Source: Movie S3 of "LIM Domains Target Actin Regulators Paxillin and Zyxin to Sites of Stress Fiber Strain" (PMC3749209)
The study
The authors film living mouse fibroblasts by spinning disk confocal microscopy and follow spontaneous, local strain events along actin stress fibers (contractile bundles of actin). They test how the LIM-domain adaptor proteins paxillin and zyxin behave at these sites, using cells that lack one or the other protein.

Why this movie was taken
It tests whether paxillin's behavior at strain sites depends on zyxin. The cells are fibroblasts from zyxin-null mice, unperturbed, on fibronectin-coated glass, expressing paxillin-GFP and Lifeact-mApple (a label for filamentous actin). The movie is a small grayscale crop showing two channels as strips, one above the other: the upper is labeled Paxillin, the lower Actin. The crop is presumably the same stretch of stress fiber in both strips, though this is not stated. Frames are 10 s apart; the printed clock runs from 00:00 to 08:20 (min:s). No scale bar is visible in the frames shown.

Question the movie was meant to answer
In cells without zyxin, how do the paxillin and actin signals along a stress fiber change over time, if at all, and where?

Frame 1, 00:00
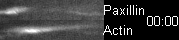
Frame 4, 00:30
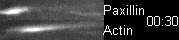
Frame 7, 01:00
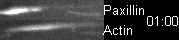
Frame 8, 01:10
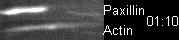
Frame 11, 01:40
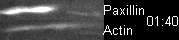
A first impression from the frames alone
Adhesion loads paxillin for about 50 s before the fiber yields beside it. In the frames, the plaque brightens steadily from 00:00 to 00:50 while the distal paxillin streak does not. Only then does the dense actin dim and a paxillin segment appear. In other work, stretch raises adhesion paxillin. A slow load ramp that ends in local yielding is therefore a plausible inference, and adhesion loading could forecast a strain event. Which came first is unproven: an early slow stretch of the fiber, seen as the inward spread of actin from 00:20, may itself accompany the loading. This is a single event, with a saturated display and a plaque cut by the crop edge.

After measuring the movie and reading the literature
Adhesion paxillin rises while the fiber already stretches
In one event in one zyxin-null fibroblast, a focal adhesion gains paxillin for at least 40 to 50 seconds before a paxillin-rich strain site appears beside it, but the actin fiber is already shifting and thinning there during those same seconds, so the movie does not show that adhesion loading comes first.

What would settle the claim could not be tested: no baseline before frame 1, no raw data, no force, no second zyxin-null paxillin event. Everything below is 1 event in 1 cell.

A stress fiber pulls on the substrate through a focal adhesion. Sometimes a stretch of fiber gives way, thins and lengthens, and paxillin floods it. The first reader proposed that the adhesion loads paxillin for about 50 s before the fiber yields.

The brightening is real. The plaque rises over frames 1-6 and then plateaus. Columns that are unsaturated in that window gain about 45% at the outer end and 100% at the inner edge. The distal streak is flat, far background rises 2-7% and actin width holds. The early gain is +30.5 grey, against at most 9.3 over five frames later. Two cautions: the display clips, and background just below the plaque rises about 20%. The paxillin segment appears only from frame 7.

The claimed sequence is weaker. Actin over the inner plaque falls from the first frames (102.8 to 88.3 by frame 6), both edges of the dense actin move inward by several pixels, and bulk actin is already dimming at 00:40-00:50. The rise has begun by frame 1. Paxillin gain and actin change are anticorrelated along the fiber (r = -0.80), but the plaque's position outside the dense actin could produce this alone, so I give it little weight.

Seen: the two changes overlap in time. Inferred, about 50%: they are one process, a slow early stretch at the junction that turns fast near 01:00. A true precursor (about 23%) survives because the outer plaque also gains paxillin where actin hardly changes. Coincidence is about 20%, artefact about 7%. Tension as the cause is untested.

No other movie repeats it: 0 of 5. Only S9 is a fair test, and its adhesion-like paxillin falls before the event, in different cells with a truncated construct. S1 and S5 are clipped, S10's blob is flat, and S2 has no plaque.

The source paper does not discuss or quantify the plaque, but its Fig 2A shows this rise, and Fig 2B shows actin falling from about 20 s, before paxillin jumps. Its Introduction states, citing Smith 2010, that adhesion stress increases immediately before strain events. Stretch-raised adhesion paxillin is cited in print. I found no report of an adhesion-paxillin precursor, but two close papers could not be opened. What remains new is small: a measured plaque rise in one event, with precedence not established.

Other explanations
(1) True precursor: the whole adhesion loads, then the fiber yields. FOR: gain along the whole visible plaque including the outer end; segment only from frame 7; plateau then decline; known force pre-ramp. AGAINST: actin is already shifting in the first frames; no baseline; 0 of 5 repeats, S9 opposite. About 23%.
(2) Unrelated adhesion fluctuation or growth that happens to precede an event. FOR: n = 1; 0 of 5 repeats; plaque drifts by up to 9.3 grey in 5 frames late, with no event seen. AGAINST: the early rise (+30.5, same box) is about three times larger and stops when fast yielding starts. About 20%.
(3) Focus, illumination or display artefact. FOR: clipped 8-bit display; far background up 2-7%; background below the plaque up about 20%. AGAINST: distal streak flat, unsaturated bins up 45-100%, actin width steady, Perfect Focus used. About 7%.

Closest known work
Nearest opened: PMC3749209 (source). Same: this very event; Fig 2A shows the plaque rise, and the text states the force pre-ramp at adhesions from Smith 2010. What is left as new: only the measurement that plaque paxillin rises in this one event, and that actin is shifting meanwhile.
PMC3711034 (opened, passages): paxillin accumulates transiently at AFM-damaged fibers; cites Sawada & Sheetz 2002 for raised adhesion paxillin after stretch. Differs: imposed damage; no adhesion ramp before spontaneous strain in passages read.
PMC5477492 (opened, passages): RhoA activation raises traction without change in adhesion morphology; zyxin accumulates along fibers and paxillin behaves similarly. Differs: induced contraction, no precursor in passages read.
PMC11118565 (opened, passages): zyxin repair; complete rupture loses traction at the adhesion. No paxillin precursor in passages read.
PMC2954498 (Smith 2010) and PMC8684727 (Sala & Oakes 2021): tried, not in the open collection, so unread; either could contain the finding.
PMC6023913, PMC3767655, PMC9016114: abstract openings only, tension dependence of adhesion proteins.

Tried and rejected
Global brightness or focus change: disfavored by the flat distal streak, 2-7% far-background change and steady actin width, although background just below the plaque rose about 20%. Saturation creating the rise: rejected, unsaturated bins rise too. Drift of the plaque into the crop: streak shift is under 1 px, but my plaque outer-edge measure failed (zeros only), so local plaque sliding past the crop edge is not excluded. Recruitment confined to the inner plaque as the full account: rejected by the outer-end gain. Repeat in other paxillin movies: 0 of 5. Late stretch as a null: at most 9.3 grey in 5 frames against +30.5 early. The r = -0.80 is downgraded, as plaque position alone could produce a negative value.

